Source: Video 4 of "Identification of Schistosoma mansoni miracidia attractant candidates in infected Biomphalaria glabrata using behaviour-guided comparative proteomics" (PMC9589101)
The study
The authors film free-swimming miracidia of the parasite Schistosoma mansoni, the larval stage that infects snails, before and after adding water conditioned by Biomphalaria glabrata snails. The snails were either uninfected or at different times after exposure to miracidia. The behaviour is compared with the proteins found in each water.

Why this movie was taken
It is the representative recording for water from snails exposed to miracidia one week earlier. Miracidia hatched from eggs in infected mouse livers are in a 100 µL aliquot (about 30 miracidia) on a glass slide, seen through a microscope without fluorescent labels. One minute is recorded before and one minute after adding 2 µL of snail water; the moment of addition is not marked in the frames supplied. Recorded at 15 frames per second, played at double speed; many frames in the file are repeats. No clock is printed. Scale bar 1 mm. Leftover liver particles can also be in view; miracidia were tracked for speed, turning, time in view and number of tracks.

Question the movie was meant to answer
Do the number of miracidia in view, or the way they swim, differ before and after this snail water is added?

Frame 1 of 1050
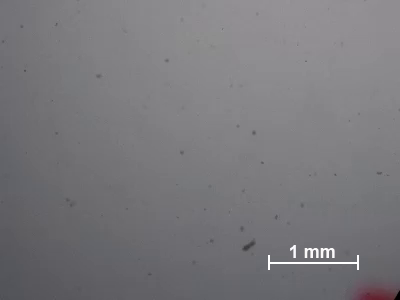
The system is a small population of Schistosoma mansoni miracidia, non-feeding larvae that burn stored glycogen and have only hours to find a Biomphalaria snail. Each is driven by the beating cilia on its epidermal plates, while muscle bends the body to steer. Sensory papillae and a central neural mass are thought to link chemical cues to swimming. In other work, miracidia in open water swim fast and fairly straight, whereas snail-derived molecules make them turn more and stay near the source. Here the water comes from snails exposed a week earlier, which probably carry developing sporocysts. The test is whether their released proteins still hold larvae in the area, or whether the parasitised host's changed secretions weaken or alter that signal.

The opening frame should belong to the baseline minute, and few if any larvae occupy this part of the drop. Only one body, in the lower part of the field, has a miracidium's proportions, elongated and roughly 0.15 mm long; it could equally be a liver fragment, since a still frame cannot show ciliary swimming. The many smaller specks are too small for miracidia and are probably liver residue. With about 30 larvae in the whole aliquot, most are probably outside the view, so counts will depend on larvae crossing it.

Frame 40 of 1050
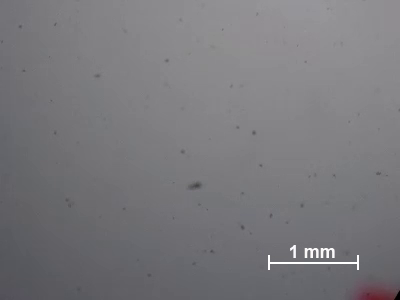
The elongated body is a live miracidium, not the liver fragment I allowed for earlier: it propels itself around the drop, presumably by ciliary beating. It first swims a tight loop about 0.5 mm across, almost stops, then runs about 1.2 mm up past the centre, swings to one side and comes back down. Its path adds up to at least 5.2 mm, yet it ends only about 1 mm from its start. If the file spans both minutes, that averages about 1.2 mm/s, against 2.2–2.4 mm/s reported for freshly hatched larvae [PMC3040701]. Its body curves as it turns, fitting muscular steering, and the broader end, probably the anterior, leads each run.

Specks close to the loop shift by about 0.05–0.08 mm while most others barely move, suggesting that its cilia stir the water locally.

The snail water has probably not been added yet, so such looping occurs without snail cues and turning alone cannot be read as attraction. With one larva visible, this is individual behaviour only.

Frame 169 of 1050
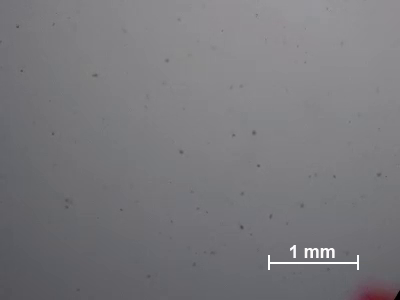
The looping miracidium leaves by swimming, broad end first: it turns back up through the centre and crosses the upper edge at about frame 57. It covers about 2.2 mm in 1.8 s if the file spans both minutes, close to its earlier pace, so it neither sank out of focus nor sped away. Its whole visit lasted at least 6.5 s, long for one larva in a patch this small.

As it passes the centre, a speck beside its path moves about 0.09 mm and then almost stops. This supports the earlier idea of local stirring, though a direct bump would look similar. Most other specks creep only 0.01–0.02 mm, so bulk flow does not carry the larva.

The patch then stays empty for about 10 s. At frames 151–157 a larva clips the lower right corner, travelling about 0.5 mm before leaving. It could be the same animal or another. Nothing here looks like mixing from an added drop, so this is probably still baseline: larvae come and go, and looping did not hold the first one here.

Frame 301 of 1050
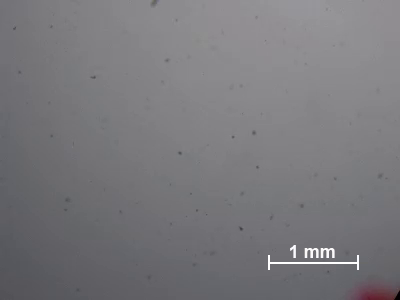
Miracidia are now crossing this patch quickly and almost straight, a different style from the earlier looping. At frames 187–195 a larva enters at the upper edge and leaves at the left, covering 2.0 mm. After about 9 s with the patch empty, another sighting at frames 277–281 runs over nearly the same ground in the opposite direction, from the left edge up and out. If the file spans both minutes, these passes average about 2.2 and 2.9 mm/s, near or above the speed reported for freshly hatched larvae [PMC3040701]. By the current frame a larva is skimming the upper edge. One animal turning outside the view or different animals would fit, so each entry may count as a new track without meaning more larvae nearby.

Both fast larvae look about 0.27 mm long, against 0.2 mm for the looping one, either because the body extends for straight swimming or because speed blurs it.

Specks creep by only 0.01–0.03 mm, so ciliary swimming and not flow moves the larvae. With no sign of mixing, this is probably still baseline, showing that both visits and swimming style vary before any snail cue.

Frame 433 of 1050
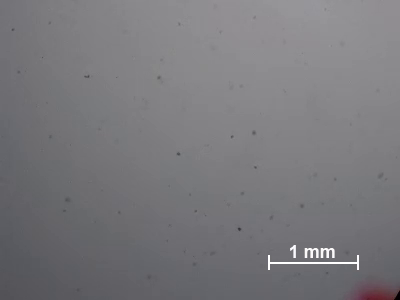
A miracidium turns back inside the patch after meeting a particle, so a single baseline visit can include slowing and reversal. A larva first skims the upper edge (frames 321–329) and leaves. At frame 341 one enters again, dives about 0.8 mm broad end first, turns sideways and reaches a suspended speck at about frame 351. The speck is displaced about 0.2 mm, backward and to the side of the larva's heading, and then stays put. A bump could do this, but so could cilia driving water toward the larva's rear. The larva then creeps at roughly 0.2 mm/s beside it for about 1 s, if the file spans both minutes, before turning sharply and leaving through the upper edge at about frame 371. Its path is 2.5 mm, but its net displacement only 0.6 mm.

The slowing could be a response to contact, or the larva may have turned partly along the line of sight. A larva touches the upper edge once more at frames 389–393, and then none is visible. These separate entries could be one animal or several. This is probably still late baseline, so turning and brief lingering need no snail cue.

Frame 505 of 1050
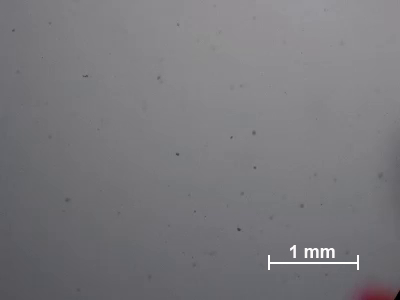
At least two miracidia use this patch during baseline, because two are in view together at frame 453. One entered at the upper edge at frame 443 and swims obliquely out past the left edge, broad end leading, at about 1.1 mm/s if the file spans both minutes. As it leaves, another enters at the lower edge, far across the field, and crosses almost straight to the upper edge by frame 467, covering 3.4 mm at about 2.2 mm/s. That matches the speed reported for freshly hatched larvae [PMC3040701]. No larva is seen afterward.

A blurred shadow grazes the lower right corner at frame 501, disappears, and returns at the right edge at frame 505. It is far larger than a larva and comes near the file's midpoint, so it may be the pipette bringing the snail water. Specks shift only 0.01–0.02 mm, so there is no sign of injection or mixing yet.

The baseline to compare against is therefore about ten short visits, with a larva in view about a third of the time, and more than half of that time comes from two animals or visits that looped.

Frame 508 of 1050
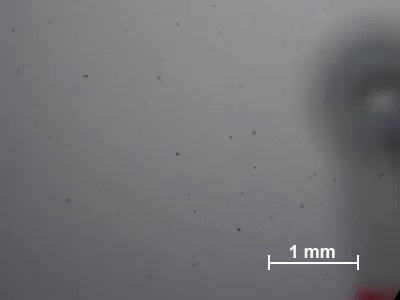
The larvae are about to meet the snail cue, but nothing shows that it has reached them yet. The shadow I suspected was the pipette now swings in over about 0.3 s, if the file spans both minutes. It has a shaft and a rounded, dark-rimmed end with a bright centre, roughly 2 mm across once blurred, which could be the tip itself or the 2 µL of snail water hanging from it. Specks beneath it stay sharp and essentially in place, so it is probably still above the drop.

No miracidium is recognisable, so the baseline ends with this patch apparently empty. Once released, snail proteins would spread over millimetres far too slowly by diffusion alone; injection flow and ciliary stirring should carry most of them, with about 50-fold dilution if fully mixed. Larvae may therefore meet patchy gradients at first, and early changes in their swimming could also reflect mechanical disturbance.

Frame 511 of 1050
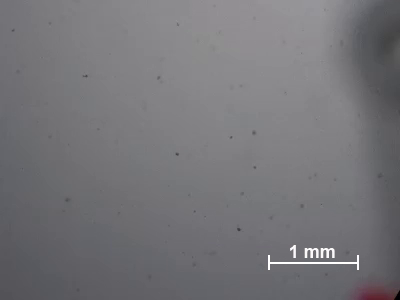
The larvae still show no response, and this patch of the drop probably has not received the snail water yet. The presumed pipette end shifts about 0.6 mm up and toward the right edge in roughly 0.3 s, if the file spans both minutes, which fits a hand positioning or withdrawing it. The specks hold their places to within about 0.02 mm, even those seen through the shadow. A tip entering the drop or releasing 2 µL close by would probably push suspended specks, so release is either still to come or happening outside the view.

No miracidium is recognisable, although the shadow could mask one at the edge. In other work, a single *Biomphalaria* peptide, P12, is enough to change miracidial swimming, but a larva must first meet such a molecule. The empty patch therefore reflects chance occupancy, not repulsion, and the "after" period should not be counted from here.

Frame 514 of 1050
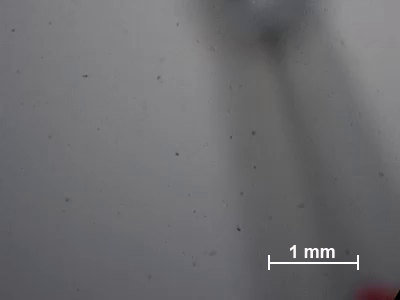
The larvae are probably still in pre-cue conditions, because the water around this patch shows no sign of receiving the sample. The presumed pipette end jumps roughly 1.5 mm or more, from the right edge to the upper edge, within a single frame step (about 0.1 s if the file spans both minutes), then holds there with its shaft trailing to the lower right. This inward swing corrects my suggestion that the pipette might be withdrawing: it is more likely being aimed. Recognisable specks, including those under the shaft, keep their places to within about 0.02 mm. Such a fast sweep through the drop should have dragged them, so the tip is probably still above the liquid.

No miracidium is recognisable, though the shadow could hide one. If release follows here, the snail proteins would probably enter near the upper edge, and larvae there would meet the strongest cue first. The patch's emptiness still says nothing about their response.

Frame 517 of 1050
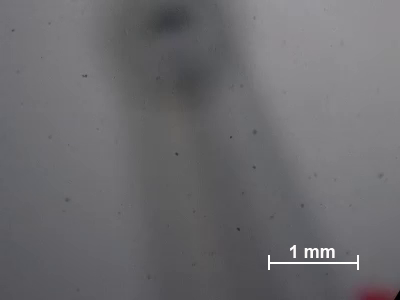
The snail water has probably not reached the drop yet, and no larva is in view to respond to it. The presumed pipette end moves further into the field over two frame steps, roughly 0.6 mm in each, then stays put. During the second step its bright centre gives way to two diffuse dark patches. A hanging 2 µL droplet would focus light like a lens, so this could in principle mark its merging with the liquid, but a tilt of the tip would look the same.

The water itself argues against release: specks keep their places to within about 0.02 mm, including those near the shadow, whereas a merging droplet should push suspended particles. A few sharpen or blur, probably through altered shading.

The larvae elsewhere in the drop are therefore most likely still in pre-cue conditions. A larva also needs time to meet the proteins once they arrive, so the absence of visible miracidia is not a behavioural result.

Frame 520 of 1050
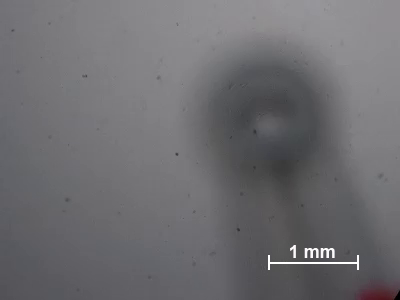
The snail water has probably not reached the larvae yet, so this patch is most likely still in the pre-cue state. The bright centre of the presumed pipette end returns, so a brief tilt best explains the dark patches seen before. The dark ring is roughly 1.5 mm across, close to the 1.6 mm expected for a 2 µL sphere. That fits a droplet still hanging from the tip, although blur makes the size approximate and an empty tip could look similar.

The end travels more than 1 mm toward the middle right in about 0.3 s, if the file spans both minutes, yet trackable specks beneath it stay within about 0.02 mm. Some change in contrast, probably from altered illumination. With no drag or injection flow visible, larvae here would have met neither chemical cue nor strong mechanical stimulus. No miracidium is recognisable, so there is still no behaviour to compare.

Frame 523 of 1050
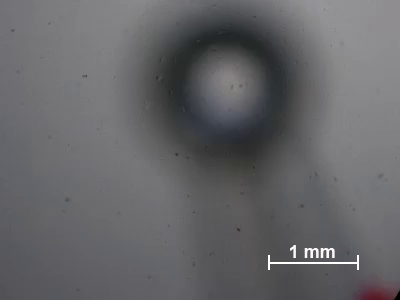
The larvae have probably still not met the snail water, although delivery looks close. The presumed pipette end shifts about 0.6 mm up and toward the middle of the view. Its bright centre widens from roughly 0.3 to 0.9 mm inside a much darker ring, as a hanging droplet would focus light if lowered or tilted. A meniscus forming where the tip touches the drop could look similar. The dark ring is now about 2 mm or more across, so the earlier match to a 2 µL sphere is weak evidence, because the apparent size changes with position.

Recognisable specks stay within about 0.02 mm, even beneath the ring and bright centre. Gentle surface contact is possible, but there is no sign of strong injection flow that would carry snail proteins down to the larvae. No miracidium is recognisable, though the dark ring could hide one, so chemical sensing and any change in swimming remain untested in this patch.

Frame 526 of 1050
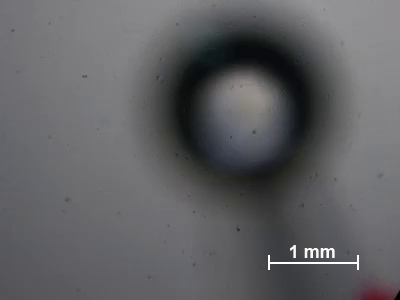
The larvae in this patch have probably still not met the snail water, although the sample now seems to be nearer the drop's surface. The presumed pipette end shifts about 0.4 mm toward the middle of the field within a single frame step and then holds. Its bright centre widens slightly to about 1.2 mm, and the surrounding ring becomes darker and better defined. Coming closer to focus favours lowering over the tilt I also considered, although contact with the surface could look similar.

Recognisable specks inside the bright centre and beyond the ring stay within about 0.02 mm. An immersed tip moving sideways this fast should drag nearby water, and a merging 2 µL droplet would probably jolt suspended specks, so neither is supported here. Without that flow, snail proteins would have little means of reaching larvae quickly. No miracidium is recognisable, though the ring could hide one, so neither attraction nor altered turning can be judged yet.

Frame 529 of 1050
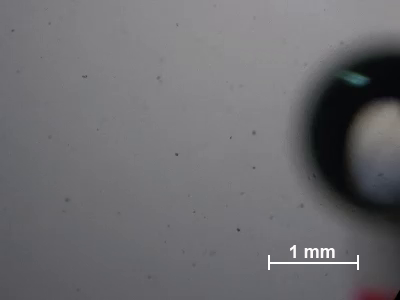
The larvae here have probably still not met the snail water, and the sample now seems closer to delivery near the right edge. The presumed pipette end moves about 0.7 mm sideways in one frame step, then roughly 1 mm sideways and down in the next, and then holds. Its rim is sharper and about 1.8 mm across. Better focus makes this size more reliable than before, so the match to a hanging 2 µL droplet (about 1.6 mm) gains some weight, though a rounded tip remains possible. The glint moves with the rim, so it is not a larva.

Recognisable specks stay within about 0.02 mm throughout the sweep, so nothing is dragging or injecting water here. The area just uncovered contains only small specks, making it unlikely that the ring was hiding a miracidium there. If release follows at this edge, larvae in that direction should meet the cue first, and this patch only after flow or ciliary stirring carries it across.

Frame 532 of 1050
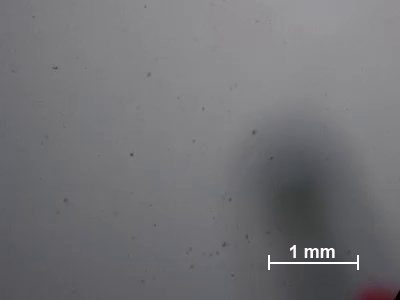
The snail water has almost certainly now been released, so the larvae's "after" period can begin here. Between frames 529 and 531 the rounded, bright-centred end vanishes and only a narrow, blurred shaft remains, which is what a bare tip would look like once its hanging 2 µL droplet had merged. This largely settles my doubt about whether the rounded end was a droplet.

Over the same interval, many suspended specks jump about 0.3–0.5 mm, mostly away from the release site, those higher up moving obliquely upward and a lower one downward. A few others hold their places, probably stuck to the glass, so the water moved and not the slide. Speck movement has slowed to about 0.05–0.1 mm by frame 532.

This merging flow probably carries snail proteins over millimetres, though much of the water moving here may simply be displaced original water. No miracidium is recognisable, so sensing and altered swimming remain unshown, and larvae drifting with this flow should not be scored as responding.

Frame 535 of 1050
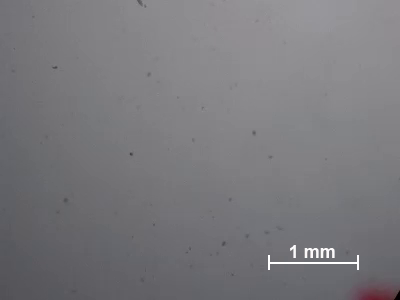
A miracidium has probably just swum in at the upper edge, the first recognisable larva since the snail water was added, but its arrival says nothing yet about a response. Its slender, oblique body is cut off by the edge, with about 0.1 mm showing, and was absent at frame 532. The speck beside it has hardly moved, so ciliary swimming explains its entry better than drift, though one position cannot exclude a carried fragment.

The pipette has withdrawn, and most recognisable specks are within about 0.02 mm of their earlier places. The merging flow has therefore largely died away, about 0.3 s later if the file spans both minutes, and mechanical disturbance should now confuse the behaviour less.

The larva is nearly 3 mm from where the pipette tip last appeared, too far for proteins to have diffused in this time. It could have met snail proteins only if the brief flow carried them there. Its turning and time in view are the first useful tests.

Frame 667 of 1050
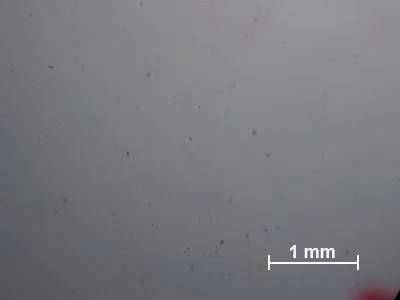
The first larva to arrive after the snail water crosses the whole patch without slowing or circling. The body at the upper edge is confirmed as a swimming miracidium: it runs almost straight to the lower edge, bends along it and leaves at the lower right by about frame 553. It covers at least 4 mm at about 2.5 mm/s if the file spans both minutes, with specks almost still, so this is ciliary swimming and not drift. It leaves about 1.1 mm from where the pipette tip appeared at release, so it may well have met some snail water and yet swam on.

The patch is then empty for about 11 s, until a larva crosses the lower left at frames 655–661, 1.6 mm at about 2.3 mm/s, and leaves. Two fast passes in about 15 s give no sign that larvae are being gathered or held here.

Diffusion would carry a small peptide only around 0.1 mm in this time, so the cue is probably patchy, largely where the initial flow left it. Baseline had similar straight passes and an empty gap of about 10 s, so chance, a weak cue, or a cue not yet met all fit, and nothing shows repulsion.

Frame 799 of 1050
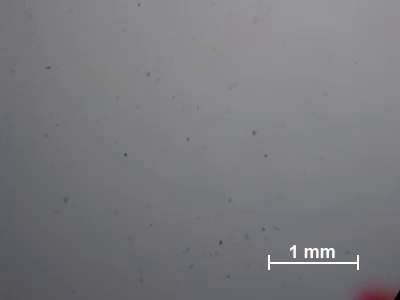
A miracidium loops inside the patch about 27 s after release, if the file spans both minutes, the first clear turning seen since the snail water was added. After about 11 s with the patch empty, it enters at the lower edge at frame 761, swings to one side, doubles back, rises and then dives out at the lower right by about frame 783. Its path is 4.3 mm but its net displacement only 1.5 mm, at about 1.9 mm/s. The body bends at the turn, fitting muscular steering with ciliary thrust maintained. At frame 773 it looks short and dark, so it probably tilted out of the viewing plane as well.

The turn could be a response to snail proteins, since the larva leaves on the side where the sample was released. However, the opening baseline larva looped in the same way and stayed longer, so the loop needs no cue.

Suspended specks creep only 0.01–0.03 mm, so flow did not carry it. It leaves after about 2.3 s, so the water from week-old exposures shows no sign of holding it here.

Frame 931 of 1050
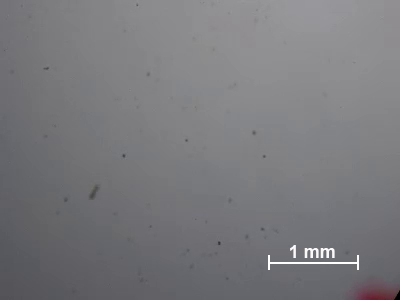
Two miracidia cross this patch about 40–46 s after release, if the file spans both minutes, and neither circles. After about 11 s with no larva, one enters near the top of the left side at frame 879 and swims straight down along that edge, 3.1 mm at about 1.5 mm/s, leaving at the bottom just after frame 897. At frame 907 another enters at the right and crosses nearly the whole field, then curves downward on the far side. By frame 931 it has covered about 3.9 mm at about 1.4 mm/s.

These are almost certainly two animals: to be one, the first would have had to cover about 5 mm in roughly a second, faster than any larva tracked here. Suspended specks creep only 0.01–0.03 mm, so ciliary swimming moves both.

The second larva starts from the side where the sample was released and still swims steadily away from it. In other work, snail extracts slow miracidia and make them turn more [PMC6358113]. Long, gently curving passes like these do not show that response, though the dose each larva met is unknown.

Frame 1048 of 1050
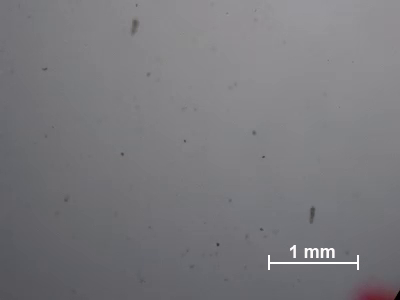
Two miracidia share this patch at about 59 s after release, if the file spans both minutes, as two did briefly in baseline, so this is not a new level of crowding. The larva that had crossed the field turns near the lower left, touches the lower edge and leaves at the left by about frame 949. The patch is empty for about 7 s, and a larva clips the upper edge at frames 1009–1011.

From frame 1025 one larva loops through the upper left: it descends about 1.8 mm, turns, hesitates and climbs back to near its entry point. That is 4.6 mm of path for about 0.3 mm net displacement, at 1.7 mm/s on average. At frame 1039 its body appears round, so it was swimming nearly along the line of sight, which makes it look slower than it is. The second larva enters at the lower edge at about frame 1045 and heads upward. Specks shift only about 0.01–0.02 mm, so flow moved neither.

The loop is compatible with snail proteins promoting turning, but the opening baseline larva looped for longer. There is no cluster, and the recording ends with larvae still coming and going, so this patch shows neither attraction nor repulsion.

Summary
Miracidia swim by ciliary beating and steer with muscle, living on stored reserves while they seek a snail. Times assume the file spans both recorded minutes. In the baseline, one larva looped through the view and swam out at the upper edge (frames 1–57, about 6.5 s). About nine shorter visits followed. Some were straight crossings at 2–3 mm/s (187–195, 277–281, 453–467), some clipped an edge, and one larva met a particle, slowed and turned back (341–371). Two larvae were in view together at frame 453. A pipette, probably carrying a hanging droplet, moved overhead from about frame 501 without disturbing suspended specks. Between frames 529 and 531 (about 60 s) the droplet apparently merged, and specks jumped 0.3–0.5 mm. This flow, more than diffusion, probably carried snail proteins into the drop, and it had largely stopped by frame 535. Afterwards larvae made about eight visits: straight or gently curving crossings (535–553, 655–661, 879–897, 907–947), an edge clip (1009–1011), two loops (761–781, 1025–1049) and a late entry (1045) that put two in view at the end.

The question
In this recording the snail water produces no visible gathering. Larvae made about ten visits before addition and eight after, and at least one was in view in about 32% of frames before and 27% after. Never more than two were present at once, and a pair occurred in both halves. Swimming did not shift toward holding either: tracked larvae averaged about 1.2 mm/s before and 1.7 mm/s after and turned somewhat less after, but two slow, looping baseline visits drive much of that difference. Loops occurred in both halves. In the study's companion recordings, plain water likewise left larvae sparse (about 0.5 in view before and after), whereas water from uninfected snails was followed by roughly seven to ten larvae in view at once. The waters from 16 hours and two weeks after exposure also show few larvae. This fits an attractive signal that is weak or lost after parasite exposure, but these are single recordings with different preparations and debris. A small effect is not excluded, and replicate drops are needed.

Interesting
First, a larva may move particles with its own ciliary current. At about frame 351 a larva reached a suspended speck, which shifted about 0.2 mm backward and to the side of its heading, and the larva then crept beside it for about 1 s. I am confident of the encounter, but not whether contact or flow moved the speck, or whether touch caused the slowing. Tracer beads with live and immobilised larvae would test it.

Second, looping appears without added snail water and looks much the same afterwards (frames 1–57, 761–781, 1025–1049). It could be an intrinsic search pattern, a response to drop boundaries, or a reaction to liver residue. I am confident that looping occurs, but not of its cause. Washed larvae in larger, differently shaped chambers would separate these explanations.

Third, several straight baseline crossings were fast (over 2 mm/s) while the baseline turning visits were slower (about 0.8–1.2 mm/s). Turning may cost speed, or larvae that turn may also swim toward and away from the viewer, which hides distance: one body looks round at frame 1039. The loops after addition were faster, so confidence is moderate at best. Filming from two directions would separate true slowing from lost depth.

